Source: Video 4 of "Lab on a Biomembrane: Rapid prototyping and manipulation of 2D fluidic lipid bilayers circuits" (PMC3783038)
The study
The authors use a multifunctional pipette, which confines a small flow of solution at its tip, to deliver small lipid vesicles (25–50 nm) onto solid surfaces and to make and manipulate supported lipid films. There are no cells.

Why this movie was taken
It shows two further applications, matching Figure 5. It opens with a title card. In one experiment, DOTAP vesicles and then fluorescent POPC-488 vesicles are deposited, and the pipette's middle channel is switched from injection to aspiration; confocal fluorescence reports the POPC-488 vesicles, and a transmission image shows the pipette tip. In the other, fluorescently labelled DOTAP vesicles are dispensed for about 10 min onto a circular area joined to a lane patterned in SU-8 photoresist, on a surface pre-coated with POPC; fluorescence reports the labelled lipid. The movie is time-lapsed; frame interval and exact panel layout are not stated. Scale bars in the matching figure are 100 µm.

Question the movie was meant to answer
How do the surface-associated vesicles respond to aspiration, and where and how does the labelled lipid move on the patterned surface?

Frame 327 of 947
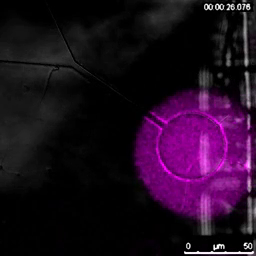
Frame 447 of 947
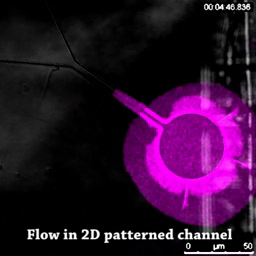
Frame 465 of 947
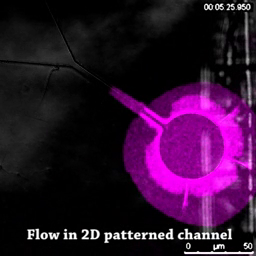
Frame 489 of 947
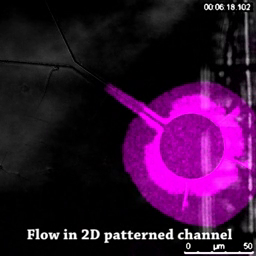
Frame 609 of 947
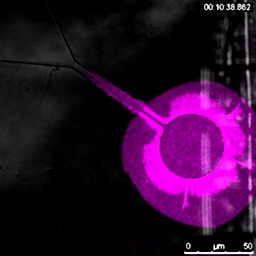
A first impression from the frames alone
A dense lipid collar starts at the rim, grows fast in lobes, then almost stops. Seen: at 0:26 there is only a thin bright rim. By 1:25 a much brighter collar with a ragged, lobed outer border surrounds the pad, and it then widens only slowly. It lies inside the fainter delivery zone and outside the pad. Established: adsorbed vesicles can rupture cooperatively at film edges, and lipid films can roll out over one another. Inference: the rim may nucleate conversion of vesicles into a film, or feed a second lipid layer onto the surrounding surface. The lobes suggest that local vesicle coverage or surface defects set the advance. The pad's smooth interior shows no such dense phase, so the effect depends on the surface or the wall.

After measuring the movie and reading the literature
Lipid overflows a glass pad and then stalls
In one experiment where labelled lipid was fed onto a small glass pad sunk in plastic, a roughly two-fold brighter lipid band spread about 14 micrometres over the surrounding plastic in a few minutes and stalled, although lipid kept advancing along the glass lane.

What cannot be tested comes first: there is one pad, no bleaching recovery, no z-stack and no rim-free SU-8. The growth is seen; the mechanism is inferred.

The observation holds. When DOTAP vesicles are fed onto the round glass pad, a bright band appears at the rim and moves out over the surrounding SU-8. In 25 of 28 usable sectors it passes 10 um by 640 s, and in 26 of 28 it slows at least four-fold. In the left sector it is 4.0 um wide at 52 s, 9.5 at 137 s, 12.7 at 300 s and 14.6 at the end. A saturating curve beats a square root in 28 of 28 sectors with equal numbers of parameters. Lobes form early and persist (r = 0.84 to 0.98). Long spikes follow fine lines visible beforehand, possibly photoresist cracks.

The striking brightness is mostly clipped. Later unclipped frames give collar 216, outer zone 105, pad 94: about two-fold, with gamma, focus and quenching unknown.

Where does the lipid come from? Between frames 333 and 447 the left collar gained at least 16 brightness units while the outer zone lost 6. Vesicles already on SU-8 therefore cannot supply it all, but may supply up to about 40%, so part of the reader's conversion idea survives. The rest came from the pad film or straight from solution, and the budget does not separate them. Lane walls help: the same edge, in the same delivery zone, carries only about 4 um, and the 3 narrow sectors all lie beside the lane mouth. That favours overflow from the large pad film, relieved near the lane. It is about 50% likely; pad lipid is never seen crossing the wall.

The lane front follows the square root of time and still moves 3.8 um/min when the collar has nearly stopped. Exhausted supply is thus unlikely as the whole reason for the stall. Friction or pinning on SU-8 is a guess.

On flat glass the one DOTAP patch in Video 1 spreads without a collar. It differs in both surface and rim, so it cannot say which matters. None of the 3 other movies contains SU-8.

The paper shows the collar in Fig. 5i-j, never mentions it, and says the front propagates only in the lane. Its supplement text does not discuss it. Layer-over-layer spreading is known, and DOTAP stacks too. This is a modest, unremarked case: leakage out of one patterned lipid circuit.

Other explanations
1. Edge-triggered conversion or uptake of vesicles already on SU-8, the reader's first idea (about 20% as the main source; a contribution is likely). For: outer zone dims from 121 to 96 as the collar grows. Against: it lost 6 units while the collar gained at least 16; lane walls with the same edge stop at about 4 um; no clear depletion halo beyond about 4 px of the front.
2. Direct capture of vesicles from solution at the growing rim, from wall geometry or local SU-8 chemistry (about 20%). The budget cannot tell this from pad overflow. For: similar final width in most sectors; weak link to outer-zone width (r = 0.41). Against: a pre-set sticky strip should brighten all at once, not by a moving front; lane walls again.
3. Focus, saturation or contrast effect (about 5% for the collar as a whole). For: the thin rim ridge is probably the wall seen end-on, and clipping is heavy. Against: the front moves about 12 um over SU-8, and collar and outer zone share that surface with a 2.1 ratio when unclipped.
4. Other or mixed (about 5%). Monolayer plus bilayer, two bilayers or a multilayer cannot be separated by brightness.

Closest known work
Nearest opened: PMC3783038 itself. Same collar visible in Fig. 5i-j, not described; Fig. 2e-h gives vesicle-fed DOTAP spreading on flat glass. Left as new: measured growth and stall, the lane-wall contrast and the brightness ratio, all from one pad.
PMC5102442 (passages opened): nearest independent paper. A lipid source on silicon oxide spreads as a double bilayer with a tank-tread edge. Same: one lipid layer moving over another. Differs: multilamellar source, oxide surface, no SU-8 rim, no such stall described in the passages read.
PMC4584287 (passages opened): alternating DOTAP and anionic bilayers stacked in a stencil. Same: DOTAP layers in stacks. Differs: built step by step, not by overflow.
PMC9097520, PMC2680641 (search results only, not opened): vesicle fusion and rupture on supports.
Earlier Chalmers work on lipid spreading on SU-8 is recalled only; ten searches did not find it, so priority cannot be judged.

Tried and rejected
Layer counting in frames 351-711: clipped. Square-root spreading of the collar: rejected, also after giving it an offset so both models had three parameters. First lane tracker was fooled by grey transmission signal and replaced; a flat-glass check failed in a check and was done in a check. Vesicles already on SU-8 as the only source: rejected by the budget, if brightness tracks lipid. Full depletion of supply as the sole cause of the stall: unlikely, since the lower sector stalls by 200-300 s while the lane still advances. The step at about 14:20 dims pad, outer zone and collar together and is treated as imaging brightness. The budget does not close later: outer/pad mass rises again to 164 by frame 801, because the pad dims faster, so it was used only for frames 333-447.

